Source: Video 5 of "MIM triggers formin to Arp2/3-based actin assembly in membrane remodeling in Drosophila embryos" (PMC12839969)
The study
The authors examine DMIM, the Drosophila version of the I-BAR domain protein MIM (MTSS1), in early fly embryos, where nuclei divide in a shared cytoplasm just under the surface. They ask how it relates to actin, endocytosis and the reshaping of the plasma membrane in each division cycle.

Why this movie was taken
It is one of a set comparing full-length DMIM with shortened versions. This living embryo expresses DMIM-CD-WH2-GFP, which keeps the central domain and the actin-monomer-binding WH2 domain but lacks the I-BAR domain, driven by maternal Gal4. The only signal is GFP, shown in gray (brighter means more of the truncated protein); there is no separate membrane or DNA marker. Nuclear cycle 12 is filmed from interphase to metaphase. The large panel is a grazing (surface-parallel) section; the strips above and at right appear to be the matching side (sagittal) views. The printed clock runs from 00:00 to 14:27 min:sec, about 51 s per frame over 18 frames. Scale bar 5 µm.

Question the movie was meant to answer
Where is DMIM without its I-BAR domain found in the embryo, and does its distribution change during the cycle?

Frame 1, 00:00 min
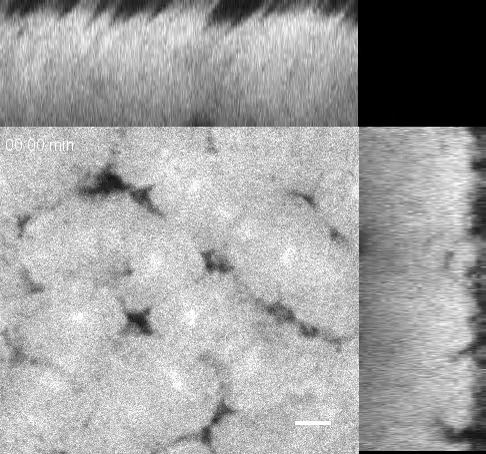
This is a syncytial blastoderm: the nuclei share one cytoplasm just beneath the plasma membrane and divide without full cytokinesis. In each interphase, actin caps raise a bud of cortex over each nucleus. As mitosis approaches, the caps spread and membrane folds down between neighbours as temporary furrows that keep spindles apart, supported by actin remodelling, membrane delivery and endocytosis. I-BAR domains bind and bend phosphoinositide-rich membrane, while WH2 motifs bind actin monomers. A DMIM lacking its I-BAR domain therefore tests whether the central and WH2 regions alone can bring the protein to the cortex or furrows.

At the start of cycle 12, the embryo is in interphase, with its surface raised into rounded somatic buds. The unlabelled clefts where buds meet are most likely extracellular fluid, since the side views show them opening to the outside. DMIM-CD-WH2-GFP fills the cytoplasm almost evenly and forms no bright rim along the clefts, so it shows no obvious membrane enrichment. Many buds carry a modest, fuzzy bright patch near their centre, possibly protein in the actin cap or around the centrosomes; without a second marker, locally thicker cytoplasm is also possible. The signal fades with depth, which light scattering alone could produce.

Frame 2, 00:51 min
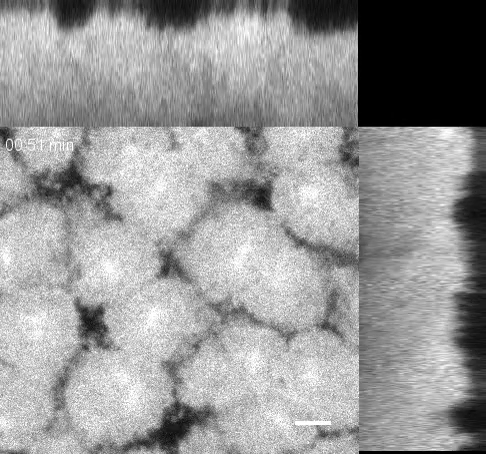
The buds over the nuclei now stand out as separate domes, with clefts that have widened and joined into an almost continuous network around them. Early in interphase, Arp2/3-driven actin growth is known to expand each cap and push up the cortex, and that probably contributes here. However, the field has also drifted sideways, and a slightly shallower section would widen the clefts in the same way, so 51 s of growth cannot be credited with all of it. A few buds remain joined by a shallow waist, possibly sister nuclei from the previous division whose caps have not fully separated.

DMIM-CD-WH2-GFP still fills the cytoplasm up to the bud edges without a rim, even where more membrane is now in view, so the truncated protein shows no obvious enrichment there. The fuzzy central patches recur in most buds and move with them, making them a real feature rather than noise. Centrosome-associated cytoplasm just beneath the cap is one plausible source.

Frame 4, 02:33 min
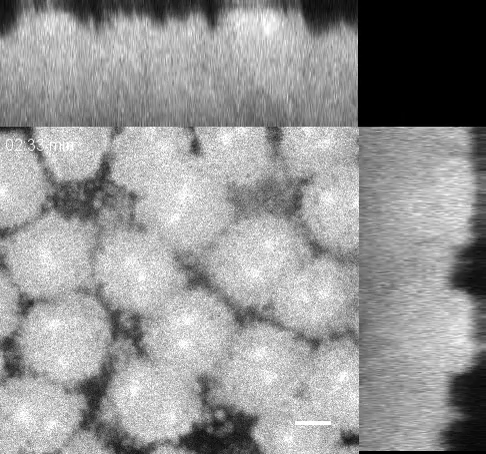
The centrosomes have probably begun moving apart. The single fuzzy patch near the centre of many buds has become two spots, roughly 3–5.5 µm apart in the clearest ones, and the pairs point in different directions from bud to bud. In these embryos, duplicated centrosomes separate over each interphase nucleus, driven by microtubule motors and aided by cortical actin. The pairing favours a centrosomal source over a general cap signal or locally thick cytoplasm, though no centrosome marker confirms it. The truncated DMIM may bind there, or simply accumulate in pericentrosomal cytoplasm.

The buds have rounded further, and the cleft has deepened between two buds formerly joined by a waist, each now carrying its own spots. That fits cap expansion around separate nuclei. Tiny rounded profiles within the clefts are probably folds or projections of the surface between caps. The protein still forms no rim along the bud edges, so the new spots bring no visible recruitment to the plasma membrane.

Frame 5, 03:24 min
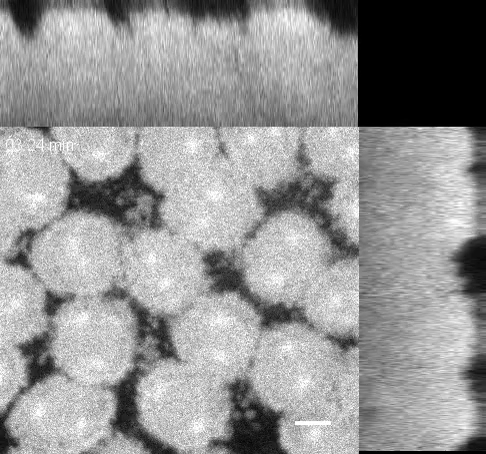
The paired spots are still moving apart over many nuclei, as separating centrosomes would. Trackable pairs gained about 0.6–1.7 µm and now lie roughly 4–7 µm apart, with one newly resolved pair near 3 µm, so separation is not in perfect step. Known outward pulling by cortical dynein on astral microtubules, anchored in the actin cap (PMC3069073), probably drives this. DMIM-CD-WH2-GFP stays with the spots as the whole field drifts, which strengthens the pericentrosomal reading without proving direct binding.

The buds are more sharply rounded and the clefts between them wider and emptier of signal, consistent with caps raising the cortex further. The surface has moved outward by a few tenths of a micrometre in the side views, so the section is if anything slightly deeper; that should narrow the clefts and cannot explain their widening. Neighbours still touch along broad contacts, so the caps have not yet spread to fill the gaps. Fine projections persist in the clefts, probably folded or villous plasma membrane, and carry only faint signal, perhaps from enclosed cytoplasm. Neither they nor the bud edges show enrichment of the truncated protein.

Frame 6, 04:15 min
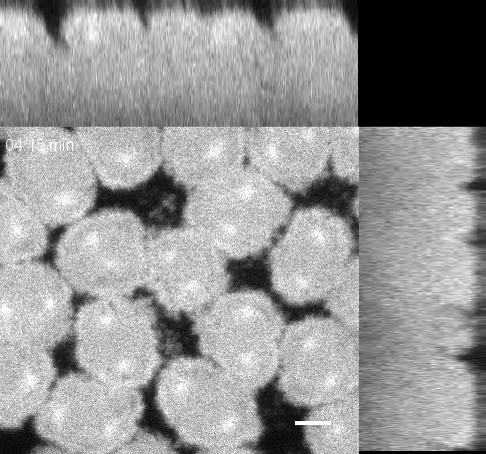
Centrosome separation, if that is what the paired spots mark, continues across nearly every nucleus. Many pairs have parted by roughly another 1–1.5 µm, with the widest now about 7–8.5 µm apart and the least advanced nearer 4 µm. Pairs that lagged earlier are now separating too, so the nuclei share the program but not its exact timing. Known microtubule motors and the expanding cortical actin cap probably drive the centrosomes toward opposite sides of each nucleus.

The spots also stand out more sharply from the surrounding cytoplasm. DMIM-CD-WH2-GFP may be accumulating around maturing centrosomes, although a small change in focus could add contrast.

The clefts hold fewer of the fine projections, perhaps because folded membrane is being drawn into the growing caps or has left the section. The buds have not clearly enlarged and still press together. Their edges and shared contacts remain without a consistent bright rim, so the truncated protein still shows no clear membrane recruitment.

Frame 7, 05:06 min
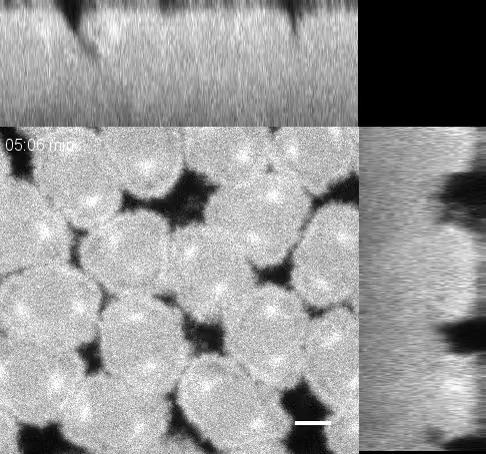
The actin caps appear to be spreading sideways and closing the gaps between buds. Most clefts have shrunk, several narrowing to slits or small corner pockets as neighbours press together along longer contacts. Arp2/3-driven cap growth is known to expand the cortex this way (PMC8410080). The surface sits at nearly the same level in the side views as before, so a change in section depth is unlikely to explain the narrowing. The side views pass through different buds after the sideways drift, so their deeper-looking clefts cannot be read as furrow ingression.

The presumed centrosomes keep separating, now unevenly: pairs that were about 4–6 µm apart have mostly gained roughly 1–1.5 µm, while pairs already near or beyond 7 µm have gained little. The laggards are catching up, as expected when centrosomes approach opposite sides of the nucleus.

DMIM-CD-WH2-GFP remains mostly cytoplasmic. A few bud margins look faintly brighter, but the effect is patchy and near the noise, too weak to call membrane recruitment.

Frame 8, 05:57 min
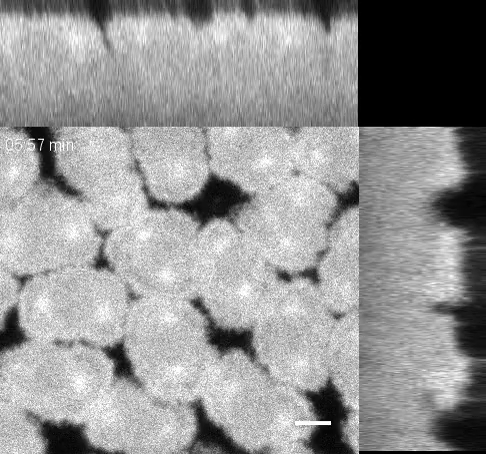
The presumed centrosomes are nearing opposite sides of their nuclei, and their separation is slowing. The typical gain has dropped to about 0.5 µm, most pairs now lie roughly 6.3–8.7 µm apart, and several gained nothing measurable. The shortest pair, formerly near 5 µm, still gained about 1 µm, so some laggards are catching up while another near 6.4 µm has stalled. A plateau is expected late in interphase, when the centrosomes sit ready to organize spindle poles, though pairs tilted in depth would look shorter.

Cap spreading is not a uniform closing of gaps. One cleft has shrunk into two small pockets, yet thin slits have appeared or lengthened between other neighbours, and the larger pockets persist. The surface lies about 0.7 µm further inward in one side view, so a shallower section probably opened some of these slits. One bud bulges around one of its two spots, perhaps where actin or microtubules push the cortex locally.

DMIM-CD-WH2-GFP remains cytoplasmic and pericentrosomal. Even along the newly visible slits it forms no consistent rim, and the faint bright margins seen earlier have not strengthened.

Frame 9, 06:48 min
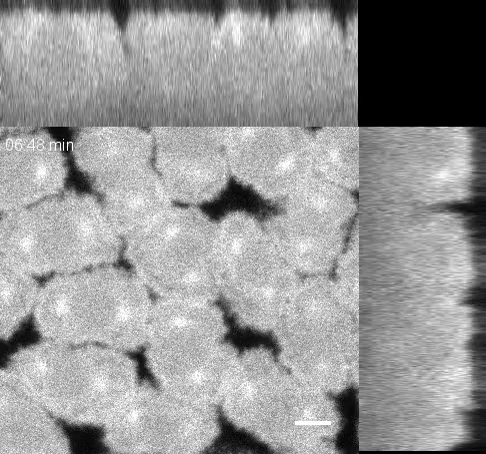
The caps are probably pressing neighbouring buds together as interphase draws on. The pair of pockets that remained from an earlier cleft has collapsed into a thin slit, other pockets have narrowed, and several rounded margins have straightened into long shared borders. The bulge around one spot also blends more smoothly into its bud. Cap growth driven by Arp2/3 is known to produce such crowding before furrows form, but a slightly deeper section could contribute, and several large corner pockets remain. The side views look flatter, though drift means they cut through different buds.

The presumed centrosomes are approaching a plateau rather than all stopping: trackable pairs gained between nothing and about 0.7 µm, and now lie roughly 6.4–9.1 µm apart. The still-moving pairs are mostly those that began closer together. This fits centrosomes settling near opposite sides of their nuclei.

DMIM-CD-WH2-GFP spots look somewhat more compact, perhaps from pericentrosomal accumulation or focus. The protein forms no consistent rim even along the tightening contacts, so closer membrane apposition has not brought detectable recruitment.

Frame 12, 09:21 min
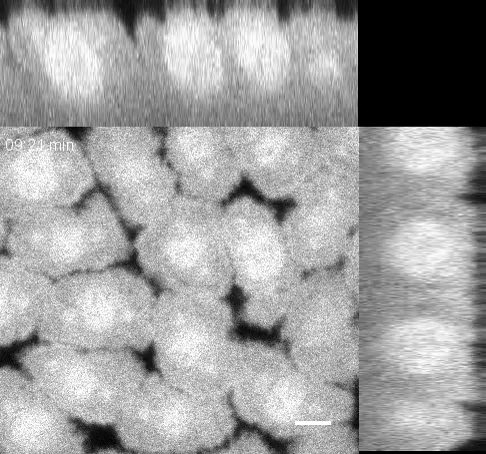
The nuclei are probably entering mitosis: from about 08:30 DMIM-CD-WH2-GFP rises in the nuclear regions, and by 09:21 most have become bright ovals about 7–8 µm wide, some 25–30% brighter than nearby cytoplasm and visible beneath the surface in the side views. Some nuclei brightened a frame earlier than others, so entry is nearly but not perfectly synchronous.

Shortly before, these regions were only a few per cent dimmer than the surrounding cytoplasm. The fragment therefore seems already present inside interphase nuclei, and equalization through a newly leaky envelope could explain only a small part of the rise. In fly embryos, tubulin rushes into the nucleus at envelope breakdown and endoplasmic reticulum gathers around the spindle (PMC4331435), so retention of protein, or exclusion of organelles from the spindle region, is a better guess. WH2-bound actin monomers are possible, but the study's construct that appears to lack WH2 also brightens, more weakly, at this step. Regulated import remains possible without an envelope marker.

The presumed centrosomal spots persisted as filling began and now faintly flank some ovals, consistent with spindle poles.

The clefts have partly reorganized into narrow borders between neighbours, perhaps as caps meet and furrows begin, yet no bright rim marks these membranes.

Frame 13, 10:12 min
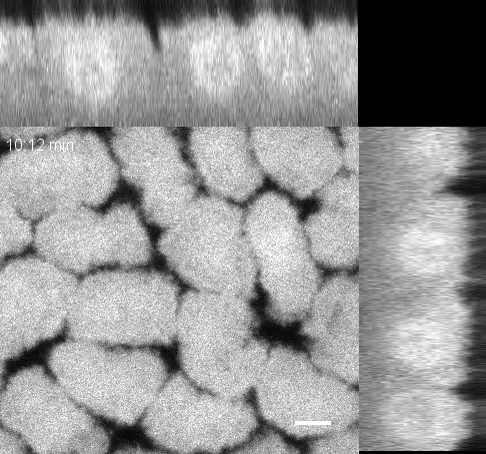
The nuclear regions are probably still in early mitosis and have not lost DMIM-CD-WH2-GFP, even though the bright ovals have almost vanished from the surface-parallel section. Both side views still show bright bodies beneath the cortex, and the embryo surface there has shifted inward by roughly 1–2 µm, so the section now passes higher, through cap cytoplasm. One elongated bud keeps a faint bright core, probably the top of its nuclear region.

In the side views these bodies look mottled and less distinct from the cytoplasm, some with a slightly dimmer interior. Condensed chromosomes or a forming spindle could exclude the protein this way, but noise and depth limit that reading.

The bud tops look flatter, as expected when caps spread in mitosis, while dark borders now outline most neighbours. The shallower section explains much of that outline: the clearest cleft reaches no deeper below the surface than before, so furrow ingression is not shown. Even along these well-exposed borders the truncated protein forms no rim.

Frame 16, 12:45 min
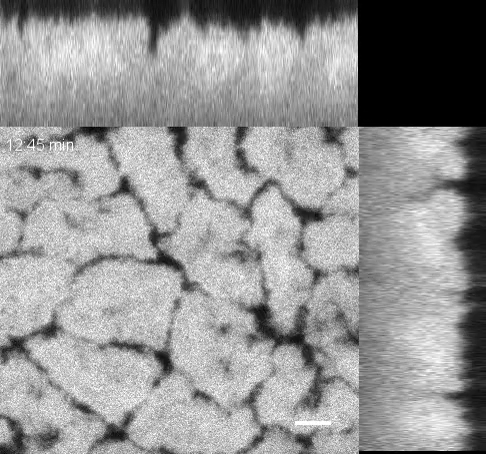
The actin caps are probably flattening and spreading as mitosis proceeds, drawing the rounded buds down into a broader, wrinkled surface. Faint dark patches appeared over a few bud centres by about 11:03, then became more numerous and sharpened into pits and curved lines, some nearly as dark as the clefts. They are most likely dips or folds of plasma membrane holding outside fluid: the study's membrane-bound I-BAR construct shows bright membrane structures inside the buds late in the cycle. A shallow section exposes them, and protein excluded by structures beneath is less likely.

Several wide clefts have narrowed, while thin borders have become more continuous between neighbours. One cleft in a side view now sends a faint, slanted extension deeper, as an ingressing furrow would, but another has barely deepened. Closed furrows would be too thin to see without a membrane label, so ingression is only suggested.

The nuclear regions stay enriched in DMIM-CD-WH2-GFP but have become less sharply bounded, shallower in depth and, in one case, drawn out along the surface. A maturing or elongating spindle could do this, or the protein may be mixing with the cytoplasm. No rim forms at borders or folds, so the truncated protein still shows no visible membrane recruitment as the cortex remodels.

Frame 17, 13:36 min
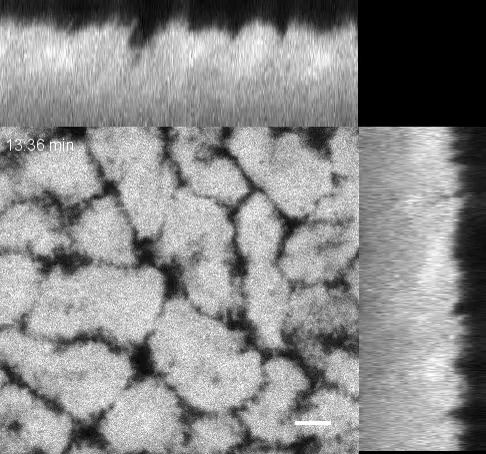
The cortex is remodelling again: several broad buds are being subdivided. A fold over one broad bud has opened into a gap that nearly splits it, and other buds carry new notches or waists. This may be simple surface folding, but it could also be caps parting over separating chromosomes. It comes about five minutes after the nuclear regions brightened, whereas mitosis from envelope breakdown to re-formation was reported to last about three minutes in cycles 10–12 (PMC3813724). The movie is described as ending at metaphase, and no chromosome marker settles the stage.

Clefts that had narrowed are wide again around most buds. Both side views show the surface roughly 0.6–0.8 µm further inward, so a shallower section probably explains much of the widening. Some pits over the buds have nevertheless faded, including one of two in a large central bud. A shallower cut should enlarge surface dips, so those folds were probably smoothed out.

Fine projections have reappeared in the clefts, probably folded plasma membrane. The slanted extension noted earlier is no longer distinct in that side view, while the other shows a faint one, so furrow ingression remains unproven given the drift.

The bright bodies beneath the cortex are now flattened and partly stretched along the surface, so DMIM-CD-WH2-GFP stays enriched around the presumed spindle regions, with no rim on the re-exposed membrane.

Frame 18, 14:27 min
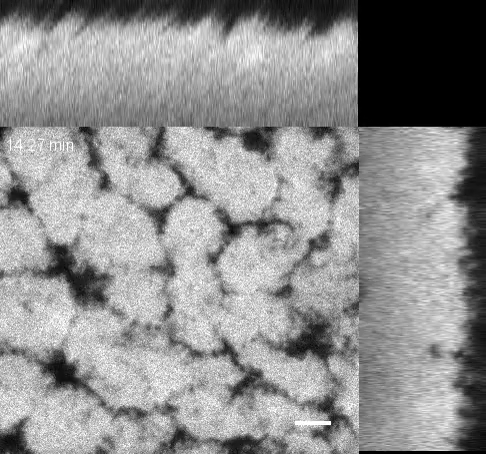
The cortex is still irregular at the end of the movie, and some buds press together along longer contacts while others carry waists or remain divided by folds. The described endpoint is metaphase, but nearly six minutes have passed since the nuclear regions brightened, so some nuclei may already have moved beyond it. The cleft between a central bud and its larger neighbour has shrunk to a faint, broken seam with a few small dark dots, probably pockets of outside fluid between apposed membranes. Other clefts have narrowed, though large corner gaps persist. The side views show the surface about 0.6–1 µm further out, so a deeper section explains part of this and supports focus as one cause of the earlier widening. The embryo has also shifted about 10 µm sideways, shearing one side view.

One side view shows a dark spot about 4 µm below a surface notch, possibly fluid trapped in a furrow; an organelle excluding the protein is also possible.

Bright bodies remain in one side view but are indistinct in the other, perhaps because drift has moved the cut off them. DMIM-CD-WH2-GFP therefore changes mainly within the cytoplasm and nuclear regions: across this movie, it shows no consistent membrane rim. That fits a need for the I-BAR domain in membrane recruitment, although the full-length comparison is not shown here.

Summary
In the syncytial embryo, nuclei share cytoplasm beneath the plasma membrane. Actin caps are known to raise buds over them and, as mitosis nears, spread until temporary furrows separate neighbouring spindles.

Rounded buds stood out by 00:51–03:24. DMIM-CD-WH2-GFP filled their cytoplasm, with fuzzy central patches that had become paired spots by 02:33, typically 4 µm apart. The pairs moved apart to roughly 6.4–9.1 µm by 06:48, ever more slowly, as centrosomes would when approaching opposite sides of a nucleus. Meanwhile, many buds pressed together along longer borders, probably through cap growth.

The nuclear regions were only slightly dimmer than cytoplasm at first. From about 08:30 they brightened, forming ovals by 09:21 some 25–30% brighter than nearby cytoplasm, probably as mitosis began. Bright bodies remained beneath the cortex at 10:12 and later became flatter and less distinct. From about 11:03 to 14:27 the cortex wrinkled and several buds became subdivided. Focal drift complicates cleft width, and without a membrane label closed furrows could go unseen.

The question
Without its I-BAR domain, DMIM is found mainly throughout the cytoplasm, with modest enrichment in spots that are probably pericentrosomal. Its distribution does change: the spots pair and separate (02:33–06:48), then the protein concentrates in nuclear regions (09:21, and the side views at 10:12). It forms no consistent rim at bud edges, clefts or folds, even where borders are well exposed (03:24, 05:57, 10:12, 14:27).

The movie answers clearly for overall distribution, but only partly for membrane, since weak binding could hide beneath the cytoplasmic signal. The matching movies help: the I-BAR domain alone lights bud contacts about 30–55% above the flanking cytoplasm, while the faint bands seen here at a few contacts are 3–10%, no more than chance lines through cytoplasm can reach. Full-length DMIM marks the cortex before mitosis and then becomes cytosolic. Together these support an I-BAR requirement for visible membrane recruitment, though expression levels and section depths were not matched.

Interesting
1. The truncated protein follows presumed centrosomes (02:33–06:48). It may bind pericentrosomal material or actin there, or collect passively in that cytoplasm. I am fairly confident of the centrosomal position, but not of binding. A centrosome marker, a GFP-only control and a WH2 mutant would help.

2. Nuclear regions go from nearly cytoplasmic level to clearly bright around 08:30–09:21. Full-length DMIM and the construct with I-BAR and central domains are strongly excluded from interphase nuclei, so losing the I-BAR domain may let this fragment in, perhaps because it is smaller or not held at membranes. Both longer proteins also become slightly enriched, by about 10–20%, after the nuclei open, so part of the brightening is not special to this fragment and WH2 is apparently not essential for it. Retention in the spindle region or organelle exclusion could explain it. Test with envelope, DNA and tubulin markers, photobleaching recovery, and GFP-only and WH2-mutant controls.

3. The late cortex is folded, with wide gaps and buds that split or pinch (12:45–14:27). Membrane inside the buds and late fading of borders also appear in the control membrane movie, so this need not be an effect of the fragment. Five to six minutes after the nuclei brightened is longer than the roughly three minutes reported for mitosis in cycles 10–12 (PMC3813724), so the caps may be splitting as nuclei leave metaphase. Confidence is low, because drift, section depth and missing chromosome and membrane markers leave the stage open. Membrane and DNA markers in embryos expressing GFP alone, the fragment or full-length DMIM at matched levels would decide.

